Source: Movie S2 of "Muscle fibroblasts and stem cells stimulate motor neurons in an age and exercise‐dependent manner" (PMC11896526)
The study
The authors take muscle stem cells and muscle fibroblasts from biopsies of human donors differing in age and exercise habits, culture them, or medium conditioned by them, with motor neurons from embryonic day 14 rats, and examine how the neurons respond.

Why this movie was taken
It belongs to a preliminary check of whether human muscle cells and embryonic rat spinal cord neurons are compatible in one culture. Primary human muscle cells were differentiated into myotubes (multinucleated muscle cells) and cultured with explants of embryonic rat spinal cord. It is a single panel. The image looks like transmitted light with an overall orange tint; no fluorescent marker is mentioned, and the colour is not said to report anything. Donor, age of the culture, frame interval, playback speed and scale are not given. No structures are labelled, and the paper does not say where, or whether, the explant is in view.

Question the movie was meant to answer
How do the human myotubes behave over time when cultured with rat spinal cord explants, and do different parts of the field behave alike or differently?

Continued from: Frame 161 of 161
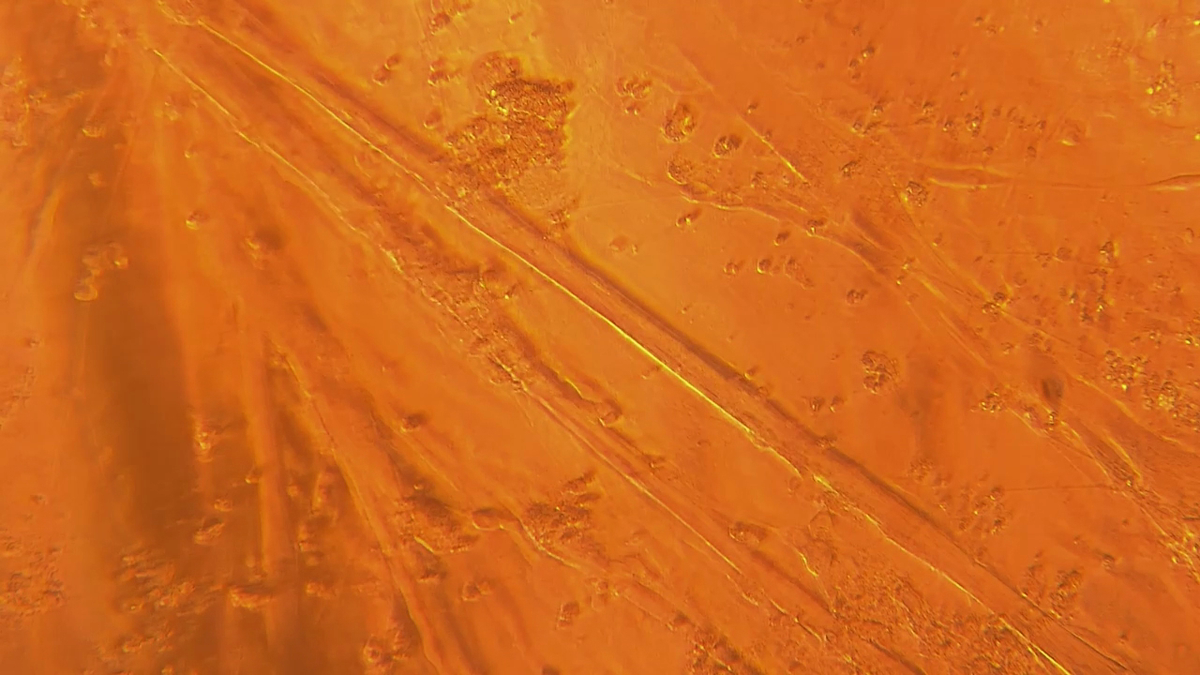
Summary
Differentiated human myoblasts fuse into myotubes, whose sarcomeres shorten when calcium is released and lengthen when it is pumped back. Here, two probable myotubes lie straight, side by side, and contract five times. Contractions begin at frames 17, 63, 101, 125 and 142. In each, both fibres slide quickly away from the clump end, come close to full shortening within about five frames, hold briefly, and return more slowly over roughly ten frames or more. Full shortening falls near frames 24, 69, 106, 130 and 147. The steps toward the clump end, for example at frames 26–34, 72–80 and 109–115, are relaxations.

The intervals shorten in order: 46, 38, 24 and 17 frames. As the pauses shorten, the fibres relax less completely before the next contraction. At frame 161 they are nearly at rest but still a quarter (larger fibre) to a third (its partner) of the peak excursion short of their starting position.

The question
The movie answers most of it. The human myotubes survive in an extended form and contract repeatedly, at a quickening pace up to the fifth contraction. The field does not behave alike: the pair moves together, starting within a frame of each other, while thin cells and rounded bodies on both sides, and the clump's far edge, stay still. This argues against stage drift or fluid flow. Comparing frame 60 with frame 108 shows it best.

The movie does not show innervation. In other work, primary human myotubes usually contract only if innervated or stimulated, and blockers of acetylcholine receptors stop the contractions in such rat–human co-cultures [PMC6151842, PMC7599749]. Rat motor input is therefore the likelier trigger, but here the explant and axon contacts cannot be identified, and there is no muscle-only control or nerve block. Without a frame interval, rates in real time are unknown.

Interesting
First, shortening is not uniform. Most of the visible larger fibre slides almost as one piece, but its displacement falls nearly to zero along the far stretch beyond the kinks, which shortens by roughly a tenth. Muscle pulls and does not push, so the active sarcomeres are probably there, and the part near the clump is towed. Fairly sure that the far stretch shortens; less sure that only that part is active. Tracking sarcomere spacing with calcium imaging would test it.

Second, the two myotubes start together, but the larger relaxes one to two frames before its partner in every cycle, and the dish surface visible between them does not move. This favours shared activation, by one axon, two axons firing together or electrical coupling, over one fibre simply dragging the other, although the fibres could be joined out of view. Paired voltage or calcium recordings, with tubocurarine and tetrodotoxin, would test drive.

Third, as the contractions come faster, the fibres travel less far, by about a fifth to a quarter, mostly because they start from a less relaxed position; the peak itself does not fall. This could be the beginning of twitch summation, from calcium not fully cleared, or slow mechanical recoil. Unsure which; calcium and force recorded together would separate them.

